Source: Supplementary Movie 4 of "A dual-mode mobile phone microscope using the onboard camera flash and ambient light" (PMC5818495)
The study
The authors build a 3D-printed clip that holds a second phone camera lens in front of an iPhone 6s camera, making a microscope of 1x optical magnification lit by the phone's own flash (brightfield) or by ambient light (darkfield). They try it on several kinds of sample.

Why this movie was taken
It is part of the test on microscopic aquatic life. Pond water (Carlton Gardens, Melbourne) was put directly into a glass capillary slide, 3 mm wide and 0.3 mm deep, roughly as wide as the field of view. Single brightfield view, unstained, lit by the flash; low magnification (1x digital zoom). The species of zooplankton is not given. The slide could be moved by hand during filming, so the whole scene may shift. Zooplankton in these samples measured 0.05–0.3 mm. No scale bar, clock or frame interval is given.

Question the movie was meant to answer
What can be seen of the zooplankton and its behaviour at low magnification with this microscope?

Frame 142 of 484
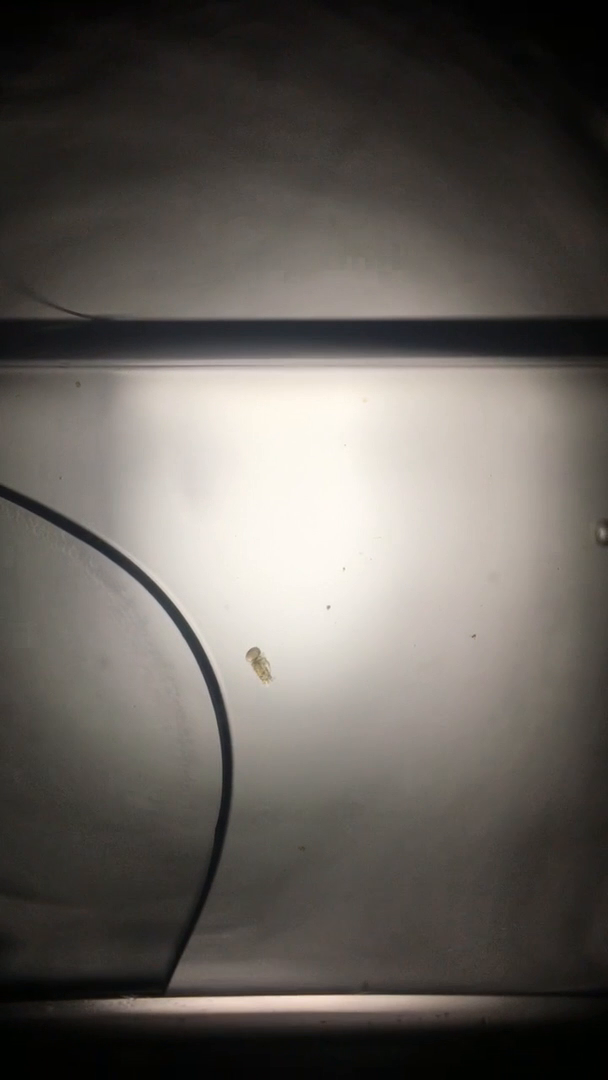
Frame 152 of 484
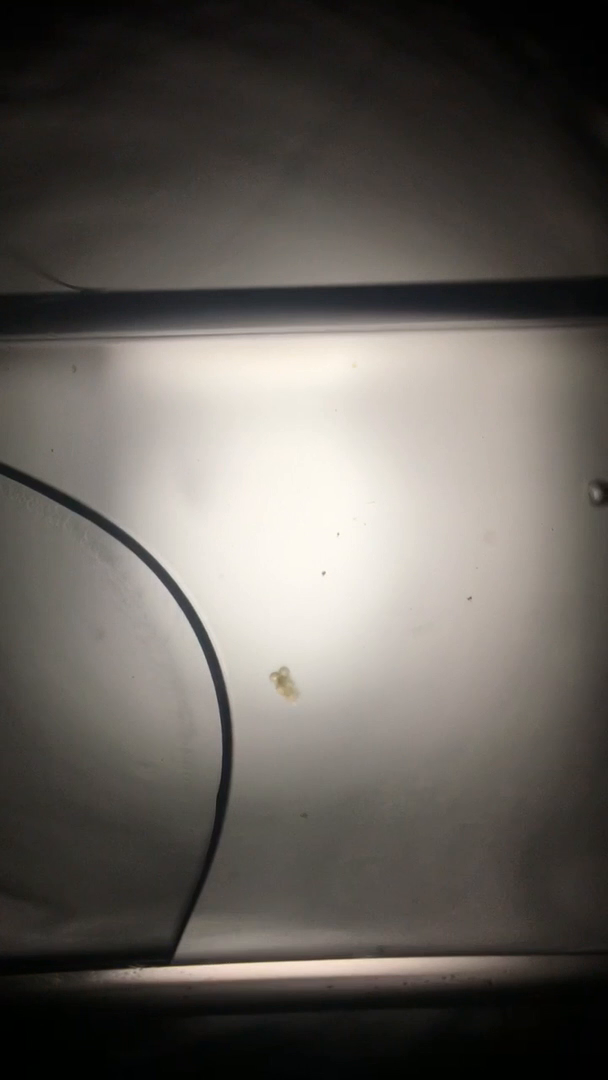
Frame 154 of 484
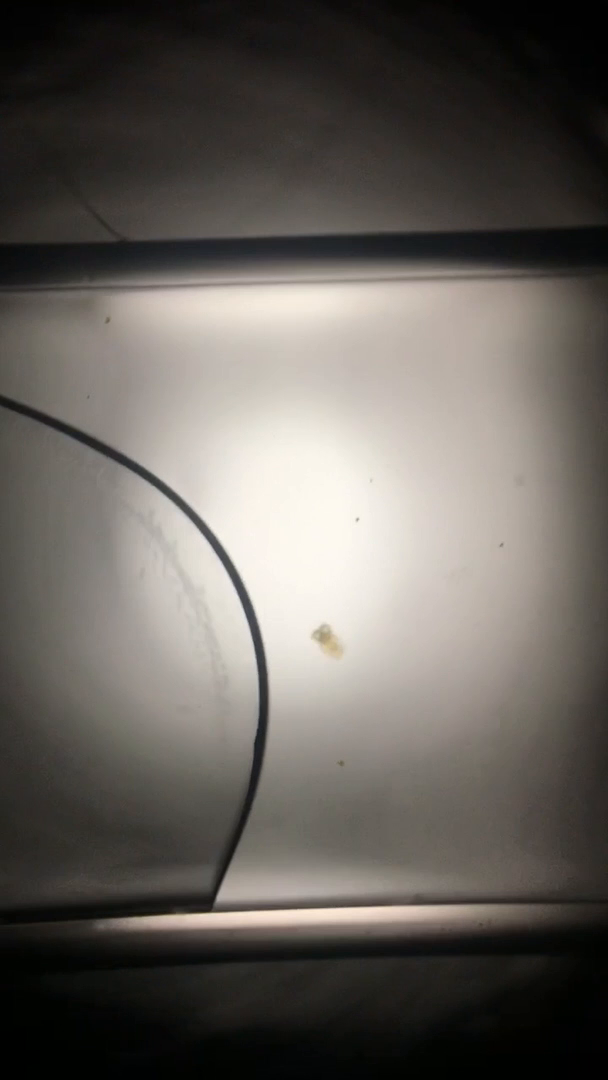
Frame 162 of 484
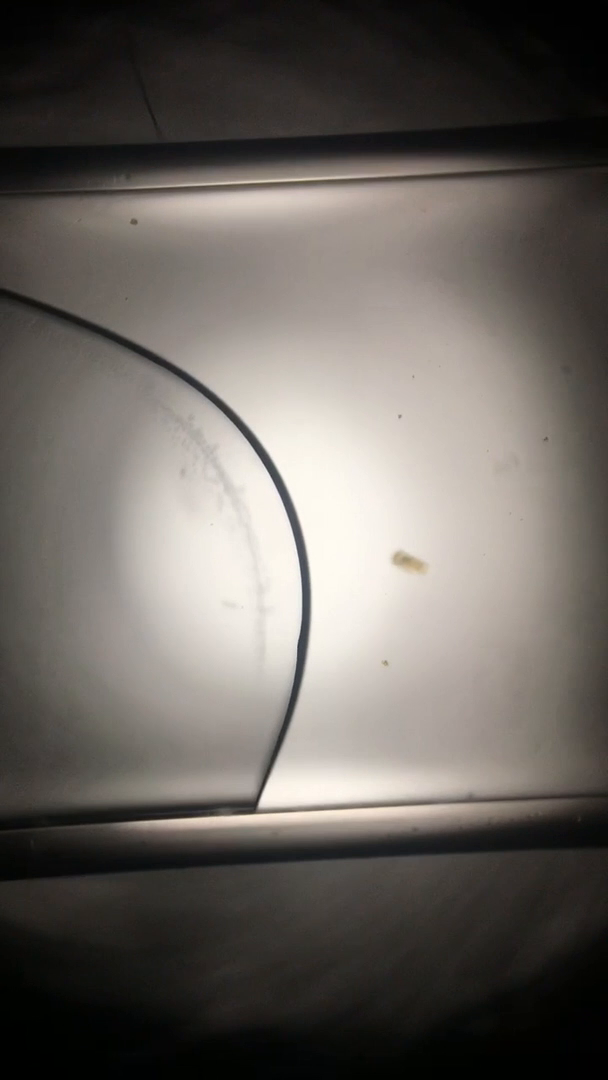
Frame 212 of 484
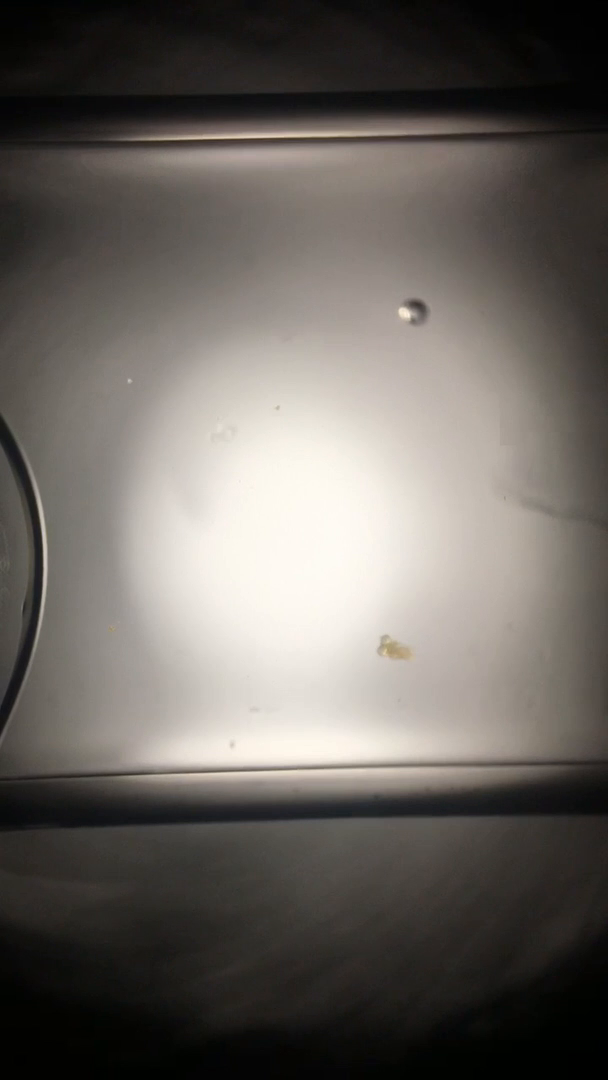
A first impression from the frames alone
A rolling swimmer whose helical course keeps bending one way for about 300°, which a fixed thrust bias alone should not produce. Seen: the heading runs in one sense from across the channel, to along it, back across, then along it the other way. Meanwhile the body rolls about once per 27-30 frames. Established: a swimmer with constant speed and constant rotation fixed in its own body follows a helix with a straight axis, because rolling averages out a body-fixed bias. My notes' suggestion of a standing bias in ciliary thrust is therefore incomplete. Inference: something must modulate the helix or act in the slide frame. Candidates are rolling close to the upper or lower glass, which makes other microswimmers circle; light-guided steering relative to the flash spot, which moves over the slide as the operator follows the animal; or gradual change in ciliary beating. The 0.3 mm depth makes a surface effect plausible, but the movie has no depth information.

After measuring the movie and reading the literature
Corkscrewing rotifer bends left through 300 degrees
With the hand movement of the slide removed, one egg-carrying pond rotifer corkscrews about eleven times along one large left-bending loop, with two nearly straight stretches, and the movie cannot say whether glass contact, light or its own steering bends the path.

The tests that would name a cause could not be run: depth, nearer glass face, displaced light and more animals. What follows is one bend in one rotifer.

The animal is a Brachionus-like female carrying two eggs (Figure 6). The claim is that its helical course bends one way for about 300 degrees while the body rolls, and that a body-fixed thrust bias cannot do this.

The operator moves the slide, so I put the track into slide coordinates. Two automatic stabilisations failed and were caught by the wall tilt and an air bubble. The accepted track uses the walls, bubble, specks and a scratch. A held-out bubble reading missed by 15-20 pixels, but correcting for it leaves the net turn at 293-296 degrees.

The observation holds. The rotifer swims an anticlockwise loop, 3.8 by 2.3 mm, and its roll-averaged heading turns 295 degrees by frame 418 and 323 by frame 425, when the final turn has begun. The path weaves every 28-31 frames, about eleven times; the front narrows twice per weave and the eggs swing across once per weave, as true rolling predicts. A speed test of the 3D helix was only marginal.

The bend is uneven. All ten 31-frame windows turn left, but from 3 to 59 degrees. Two stretches are almost straight (+10 and +4 degrees), while frames 180-348 hold 214 degrees. The fastest window ends near the upper side wall.

The kinematic argument is right, but bending a helix over several rolls is familiar: steady in sperm following a gradient (PMC4557273), light-guided in larvae (PMC2781859), and Paramecium occasionally circles and turns more in thin films (PMC4541324).

The cause is untested. Helix plus body takes up much of the 0.3 mm depth, so glass influence is plausible. Simple turning toward the flash spot is disfavoured: in frames 265-321 the spot lay on the right while the animal turned left. Side walls cannot explain the mid-channel bend. Active or spontaneous steering remains equally plausible. Ten same-sign windows from one smooth track count as little more than one event.

Movie 5 is the same animal, with one leftward turn by eye. In Movie 6 a different organism makes about 3.2 clockwise loops, so the direction is not shared between the two kinds. The source paper's text, Figure 6 and supplement report no path or curvature. I rate this a real, measured but ordinary behaviour.

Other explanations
1) Registration or hand-motion artefact: held-out error 15-20 px, but net turn unchanged. Below 5% for the net turn.
2) Near-glass circling (upper or lower face): for, tight depth, same sign in 10 of 10 windows, and another organism circling in the same kind of slide. Against, straight stretches. Bend rate versus animal sharpness rho 0.37 (shift null -0.28 to 0.19), but sharpness is not calibrated to depth. About 35%.
3) Active or spontaneous steering, or gradual ciliary change: for, graded turning 0.6-1.5 mm from side walls (frames 264-320), same-sense turning near frames 45-90. No direct evidence. About 40%.
4) Turning toward the flash spot: spot on the turning side in 74% of frames, but on the opposite side in frames 265-321 while the animal turned left 27 and 49 deg per roll; rho -0.11, inside the null. About 10%; light direction in depth untested.
5) Side-wall avoidance: may explain frames 316-348, not the mid-channel bend; rho -0.05. About 10% as main cause.
6) Rocking rather than rolling: disfavoured, about 10% (separate question from the cause).
7) Chance drift: the 10 windows belong to one smooth track and count as little more than one event; a lasting one-sided bias is not shown.

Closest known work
PMC4557273 (opened), nearest for the geometry: sea urchin sperm swim helices whose axis bends steadily toward a gradient, interrupted by sharp turns; small periodic modulation produces steady helix bending. Same: graded bending of a helix axis. Differs: flagellate, known chemical stimulus, full 3D tracking.
PMC4541324 (opened), nearest for confinement: Paramecium shows sinusoidal projected helices, rare circling back to the start even in thick fluid, and more turning in thinner films (508 vs 76 um). Differs: ciliate, collision turns.
PMC2781859 (opened): review; ciliated larvae swim helically and periodic ciliary change reorients the helix toward light. Differs: no rotifer passage returned.
PMC8376037 (opened): B. calyciflorus aggregation; no match for circle, helical, spiral, rotate or turn.
PMC4438609 (abstract only): E. coli circle near surfaces. PMC12473341, PMC10121490 (abstracts only): Brachionus speed and toxicity, no helix curvature in the abstracts.
Left as new: only the measured example in one confined egg-bearing rotifer.

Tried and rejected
Colour-only detection caught wall fringes. Corner-based chaining drifted about 8 deg from the wall tilt. Speck consensus alone locked to camera-fixed texture, exposed by the bubble. Spot side, spot ahead and side-wall distance did not predict bend rate, a weak test with one smooth track. Speed-versus-phase marginal. Egg views by eye not decisive. First Movie 6 tracking jumped to a fixed target; seeding by eye fixed it. Held-out bubble error 15-20 px.

